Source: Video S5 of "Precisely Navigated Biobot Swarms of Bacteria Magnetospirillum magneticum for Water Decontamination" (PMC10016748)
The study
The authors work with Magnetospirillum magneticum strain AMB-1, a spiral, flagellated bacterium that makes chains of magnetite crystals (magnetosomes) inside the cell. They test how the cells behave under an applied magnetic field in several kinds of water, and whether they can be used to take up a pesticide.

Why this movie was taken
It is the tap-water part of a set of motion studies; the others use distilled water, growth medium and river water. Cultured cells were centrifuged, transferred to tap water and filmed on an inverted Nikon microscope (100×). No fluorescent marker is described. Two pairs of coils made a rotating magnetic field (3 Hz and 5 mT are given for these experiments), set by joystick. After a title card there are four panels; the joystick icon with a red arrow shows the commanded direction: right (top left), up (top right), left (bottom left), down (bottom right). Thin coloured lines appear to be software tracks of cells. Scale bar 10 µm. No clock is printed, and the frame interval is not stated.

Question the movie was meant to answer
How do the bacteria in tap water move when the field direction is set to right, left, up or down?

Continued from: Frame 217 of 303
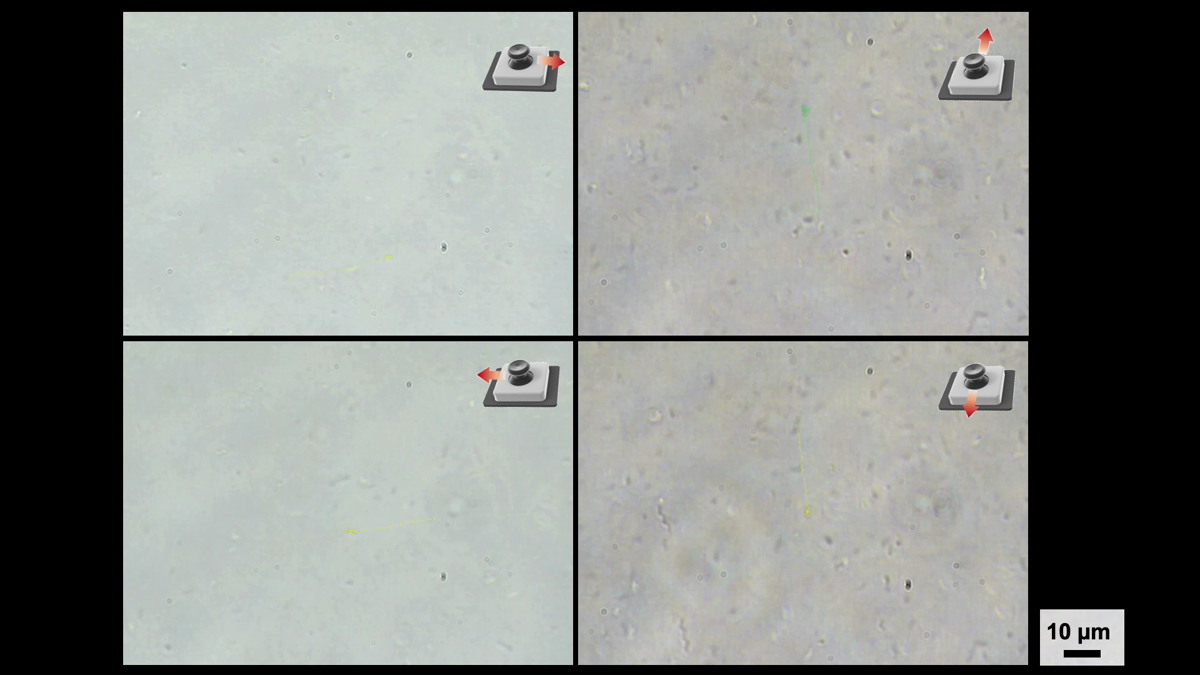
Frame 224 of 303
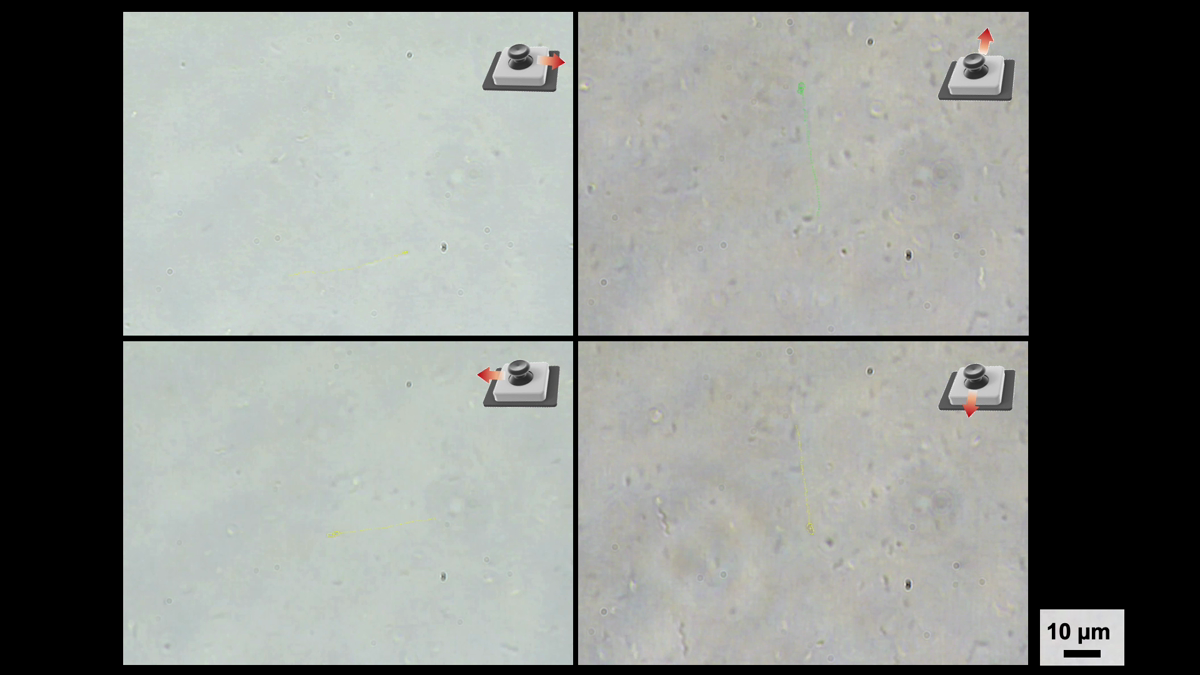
The followed AMB-1 cells keep swimming forward under every command, but the upward cell now outpaces the rest. It covers about 6 µm, against roughly 4–5 µm for the other three, and all runs reach about 26–34 µm. Such a spread could come from motor speed, cell size or distance from the glass.

If playback is real time at 30 frames per second, one 3 Hz turn carries the upward cell nearly 9 µm. A 3 µm cell tumbling end over end along glass without slipping would gain at most about 6 µm per turn, so flagellar thrust becomes more likely, though still dependent on timing.

The rightward cell heads about 16° off command and the others about 10–12°, all to the same hand of their own commands. An offset that turns with the command points to a constant bias, such as coil axes slightly rotated from the camera or a handed drift near glass, more than to weak steering. The downward cell approaches a round body that does not move, another sign that its advance is not flow.

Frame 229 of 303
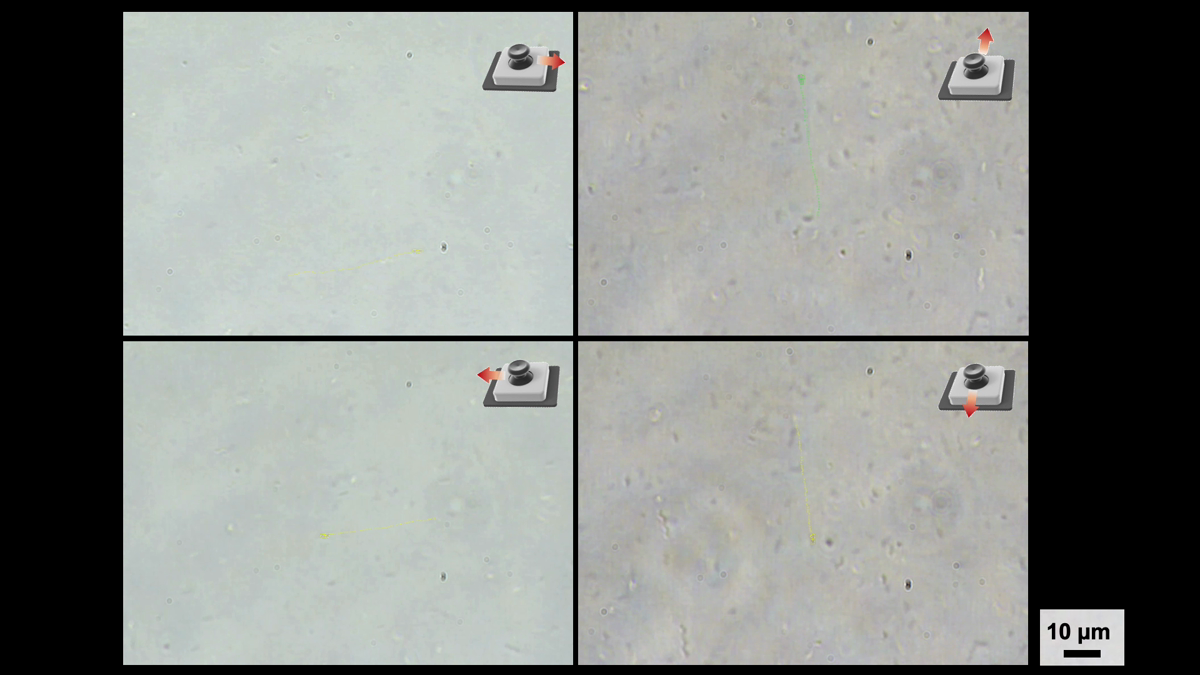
Three followed AMB-1 cells keep swimming in their commanded directions, the rightward cell gaining about 3.5 µm and the leftward and downward cells about 2.5 µm. The upward cell gains about 2 µm in the first two frames and then stops together with everything around it, lacking even Brownian jitter. That clip has most likely ended on a held image, so the stop is no evidence of motor failure or of a reversal. Up to that point it had been the fastest of the four, about 24 µm/s if playback is real time at 30 frames per second, against some 18–21 µm/s for the others.

The small unevenness of the other three is no sign of pausing flagella: the recording repeats an image every five or six frames, and repeats cost each cell some travel.

Steering holds: the leftward and rightward cells run within about 7° of command and the downward cell about 11°, as expected if the magnetosome chain keeps correcting headings. The downward cell draws level with the stationary body without being captured or clearly deflected, and unmarked cells continue along the command in the three running fields.

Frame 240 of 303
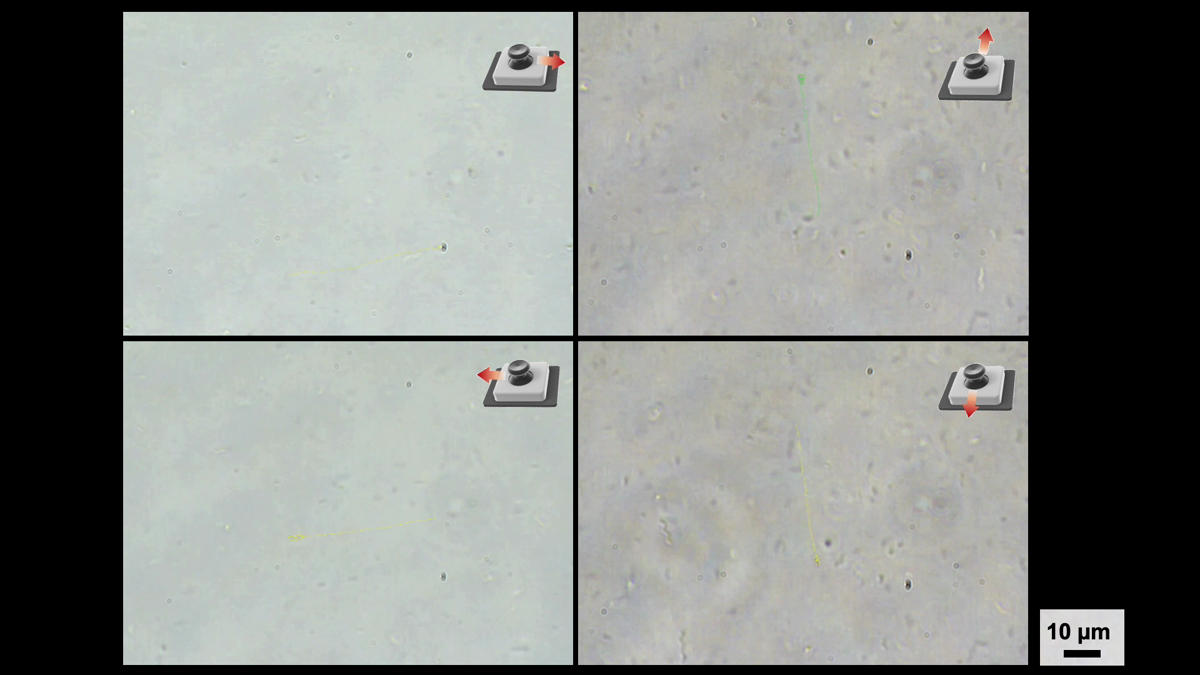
Three of the followed AMB-1 cells keep swimming along their commands: the rightward cell gains about 6 µm, and the leftward and downward cells about 7–8 µm, with no reversal. Their runs now approach 40 µm, so thrust and heading have lasted over a dozen cell lengths. The leftward cell runs almost exactly on command and the others stay within about 12°, as expected if chain torque keeps limiting heading errors. The downward cell passes the stationary body and leaves it several micrometres behind, so any adhesion or drag there was too weak to stop it.

The upward cell gains nothing, and its neighbours still lack even Brownian jitter, as expected of a clip that has ended; this is no evidence of motor failure. In the down field the long, wavy cell advances about 2 µm with its axis near the command, still much slower than the marked cell.

The rightward cell reaches a dark spot that is probably optical dirt, not an obstacle.

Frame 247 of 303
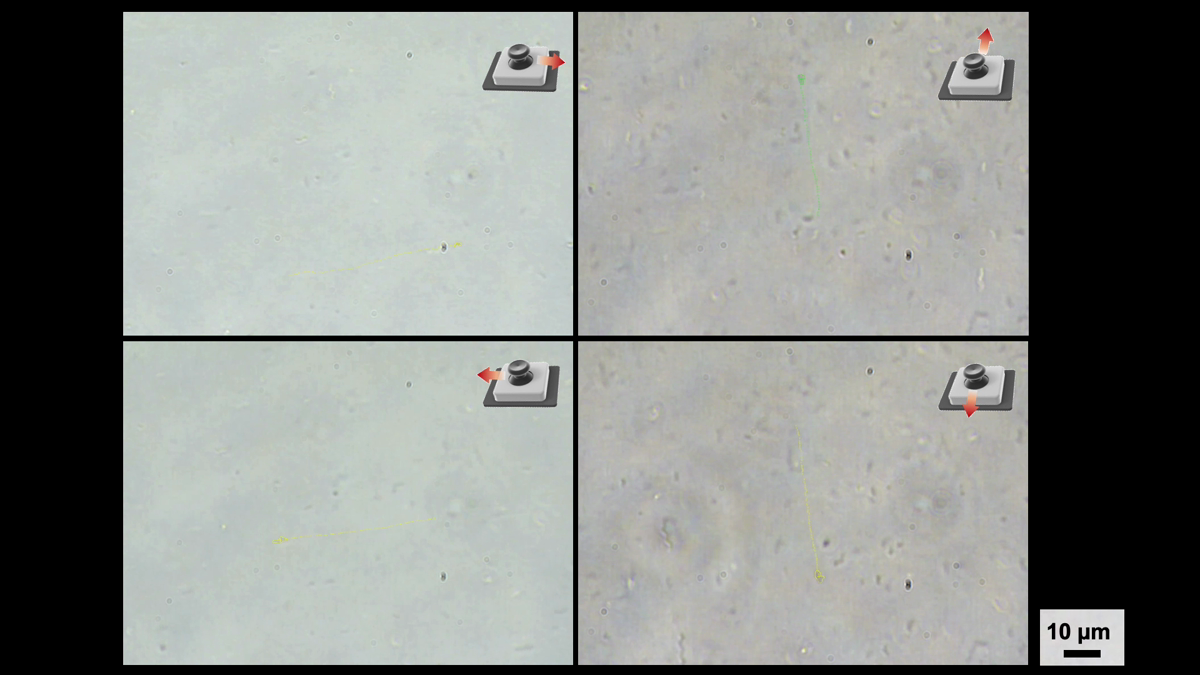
The followed AMB-1 cells in the right, left and down fields keep swimming at a steady pace, each gaining about 4–5.5 µm without a reversal. Their runs now exceed 40 µm, and their headings stay within roughly 10° of command, consistent with sustained thrust steered by the magnetosome chain. Tap water offers little fuel, so the motors are probably drawing on reserves carried over from culture, such as polyhydroxybutyrate granules.

The rightward cell passes the dark spot without deflecting or shifting it, which supports reading that spot as optical dirt. The upward cell and its neighbours remain frozen, as expected of an ended clip.

Unmarked cells advance with the marked ones in all three running fields, while a few, mostly faint ones in the right field, appear to travel the opposite way. From other work, Magnetospirillum swims in either direction along a field line [PMC11293504], because torque sets the cell's axis while the flagella decide which end leads. Cells moving against a command therefore need not lack a working chain.

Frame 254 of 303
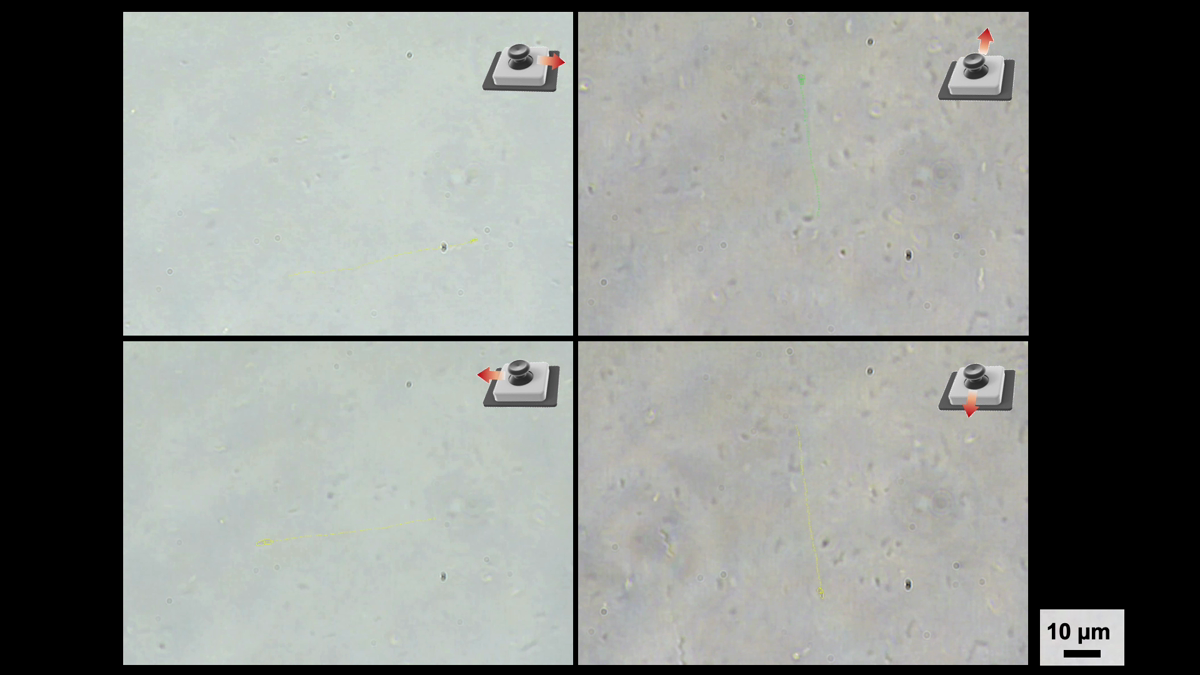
The followed AMB-1 cells in the right, left and down fields keep swimming, each gaining about 4.5 µm without a reversal, much as in the last interval. Their runs now approach 50 µm, so neither thrust nor magnetic steering visibly fades. The leftward and downward cells stay within about 7° of command and the rightward cell about 15°, as expected if chain torque limits heading errors without erasing them. The upward clip remains held.

In the down field, a large out-of-focus body changes outline, blurs further and shifts about 4–6 µm sideways, across the command. It lies well above or below the focal plane and is probably a free clump of cells or debris tilting or drifting there. Its sideways shift, unlike the path of the downward cell, suggests that flow is not carrying that cell, although the two lie at different depths. Beside it the long, wavy cell keeps creeping toward the command.

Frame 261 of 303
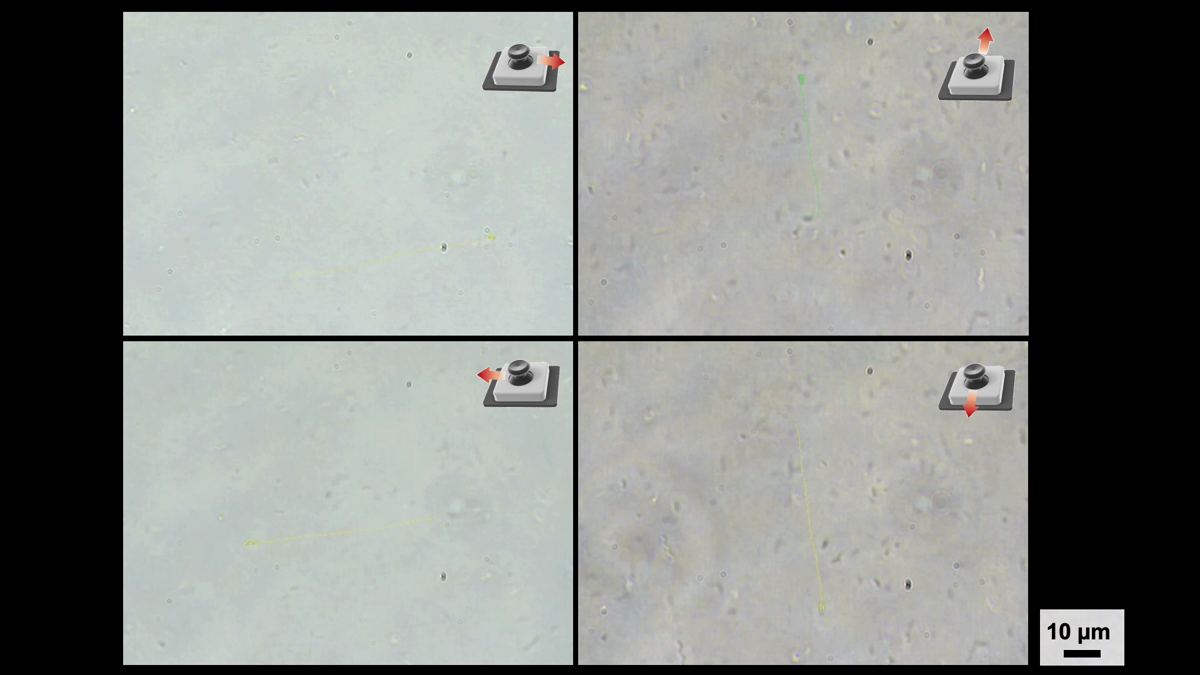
The followed AMB-1 cells in the right, left and down fields keep swimming without a reversal: the rightward cell gains about 5 µm, the other two roughly 3.5 µm. That slight slowing of two cells is within the scatter caused by uneven updates, so it does not show tiring motors. The rightward cell now heads about 10° off command, and the others within about 5°.

Their runs now reach roughly 50 µm, which makes straightness better evidence than when I called it weak. If playback is real time at about 30 frames per second, they have swum for nearly three seconds, long enough for Brownian rotation to turn an unguided cell this size by a few tens of degrees. Their smaller deviations suggest that chain torque is correcting heading, though selection of straight swimmers remains possible.

The out-of-focus body in the down field blurs a little further while staying in place, consistent with a slow change in depth. The upward clip remains held.

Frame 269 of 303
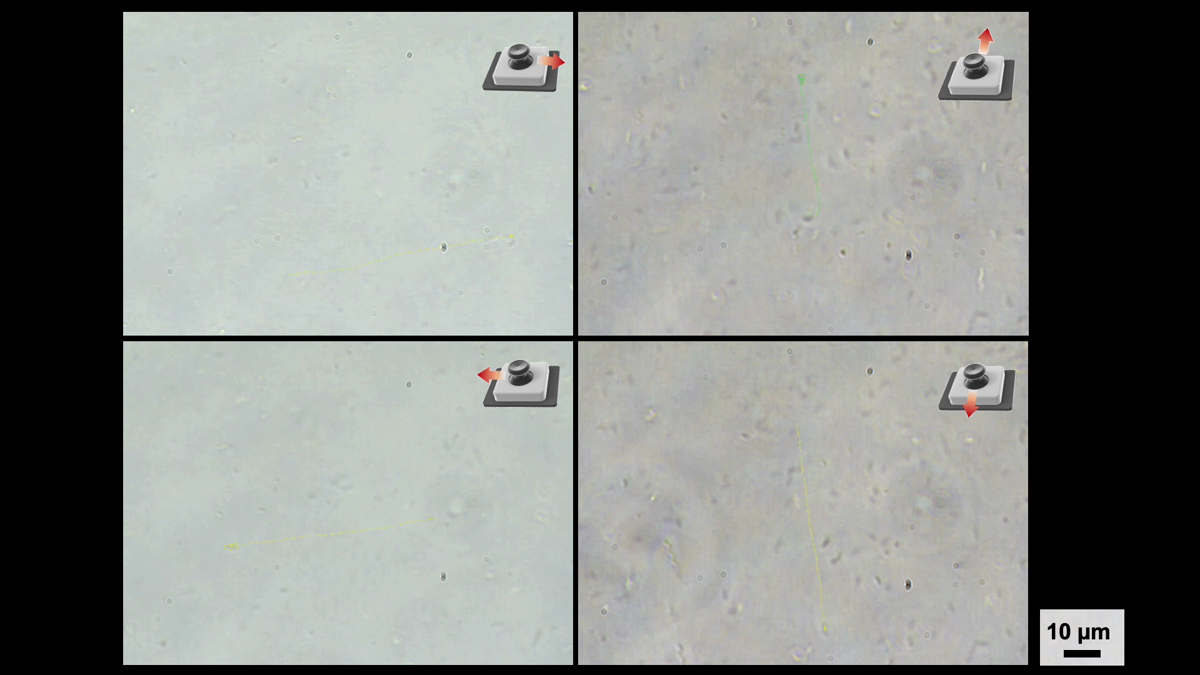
The followed AMB-1 cells in the right, left and down fields keep swimming without a reversal, and the two that seemed to slow regain their pace. The rightward and leftward cells each gain about 5 µm and the downward cell about 6 µm, so the earlier dip was probably uneven sampling or a brief fluctuation, not motors running short of energy.

Steering holds too. The rightward cell now runs almost exactly on command and the other two stay within about 10°. Over whole runs of roughly 54–59 µm, all three average no more than about 10° off. Deviations that shrink again rather than accumulate fit magnetosome-chain torque repeatedly restoring the heading.

In the right field a faint unmarked cell swims leftward, against the command, at a pace at least equal to the marked cell's. This fits a chain that fixes the axis while the flagella choose the direction along it. Beside the out-of-focus body in the down field, the long, wavy cell advances another 1–2 µm; its regular waves suggest one elongated helical cell, though cells joined end to end remain possible. The upward clip remains held.

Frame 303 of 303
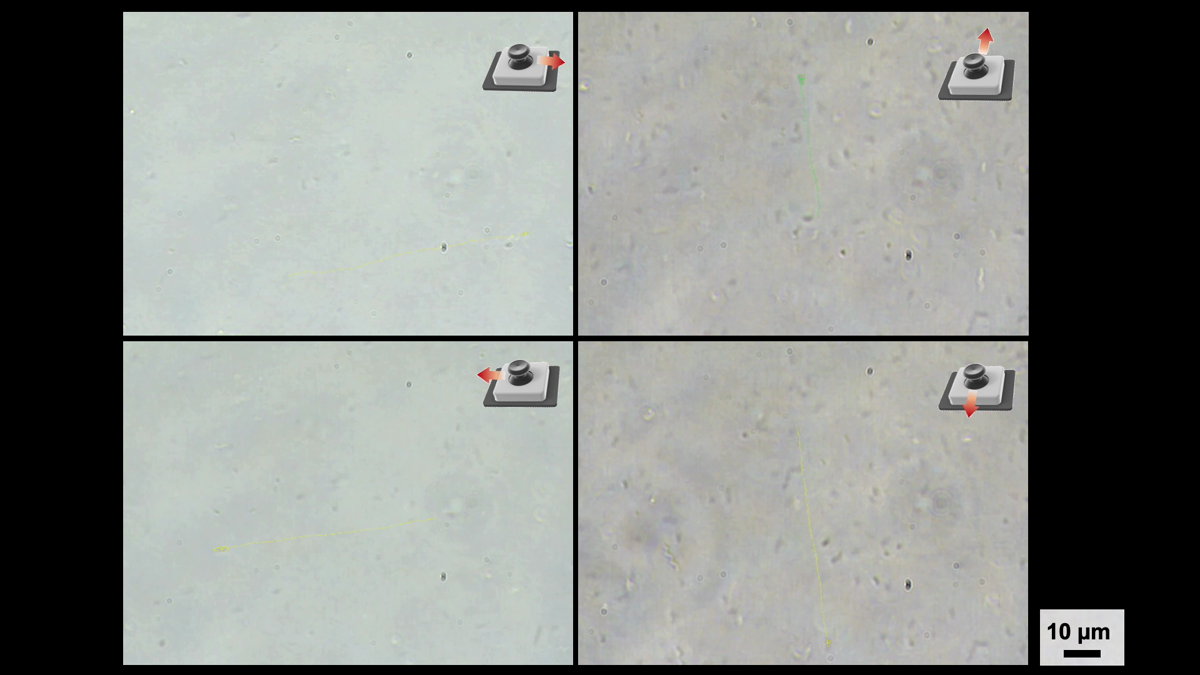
The three AMB-1 cells still being followed make one last advance before their clips end on a held image. The rightward and downward cells gain about 4 µm and the leftward cell about 2.5 µm, all early; then even their neighbours lack Brownian jitter, so this is not motor failure.

Over whole runs of roughly 36 µm upward and 57–62 µm in the other directions, each cell ends about 7–10° counterclockwise of its command, and unmarked cells travelling with them lean the same way. Flow would bias all four fields toward one side of the chamber, whereas this offset turns with the command. Coil axes slightly rotated from the camera could cause it, as could a consistent sideways drift near the glass. Relative to the field itself, the magnetosome chains may therefore hold the cells closer than the paths suggest.

In tap water, the followed cells and most of the unmarked cells that could be seen moving travelled as commanded, most likely by flagellar thrust. The immotile or stuck fraction, a reversed command within one run and behaviour without a field remain untested.

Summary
AMB-1 combines a magnetosome chain, on which a field exerts torque, with flagella that supply thrust; a uniform field turns the cell without pulling it. A title card (frame 1) gives way to cells at frame 152, held on one still image through frame 181. From frame 182 one followed cell per field travels toward its command, and many unmarked cells do the same. In the up field, several cells lying across the command swing onto it between about frames 182 and 189, so the alignment itself is visible there.

The upward run covers about 36 µm before its clip stops at frame 226; the others cover 57–62 µm before stopping at frame 275. No followed cell visibly reverses. At 30 frames per second the speeds are about 18–25 µm/s. The file repeats roughly one image in six, as when a 25-frame-per-second recording is played at 30, which fits real time but does not prove it. Other work reports about 44 ± 14 µm/s for AMB-1 in growth medium [PMC11293504].

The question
In tap water the bacteria move right, up, left or down as the field commands, in nearly straight lines 7–10° counterclockwise of the command for the followed cells. Frames 182–189 show cells turning onto the up command, frames 186, 217 and 247 show the runs growing, and frame 303 shows the finished tracks. In every field most of the cells seen moving go the commanded way, with a minority travelling against it or across it; others stay near their places. Opposite travel, stationary neighbours and shared headings that change with the command argue against flow. The movie has no field-off control, no non-magnetic cells and no change of command within a run, so it supports magnetic steering of swimming cells but does not entirely exclude field-driven rolling.

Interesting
1. All four followed paths, and the unmarked cells around them, lean counterclockwise of the command. The companion distilled-water movie shows the same lean, about 6–8° under all four commands, so tap water is not the cause. Coils slightly rotated from the camera are the simplest explanation; handed drift of rotating flagella or helical bodies near glass remains possible. I am confident of the offset, not its cause. Rotate the camera, reverse the field's rotation, and film cells far from glass.

2. Two long, wavy bodies in the down field, probably elongated helical cells, creep along the command at about 4–6 µm/s, roughly a quarter of the followed cell's pace, while a round body nearby stays put. Flow is therefore unlikely. At 3 Hz that pace is one to two micrometres per turn, which would suit field-driven corkscrewing, but weak flagella on a high-drag cell would fit too. Change the rotation frequency: corkscrewing should scale with it, flagellar swimming should not.

3. Some cells swim against their command with the body still along it, clearly one in the up field (frames 189–202) and one in the right field (frames 252–275). Torque sets the axis and the flagella choose the direction, so this may be the two-way swimming known in Magnetospirillum. Faint images limit the count. Track every cell through a field reversal: cells with a fixed magnetic polarity should make a U-turn, while those that swim either way could keep going.

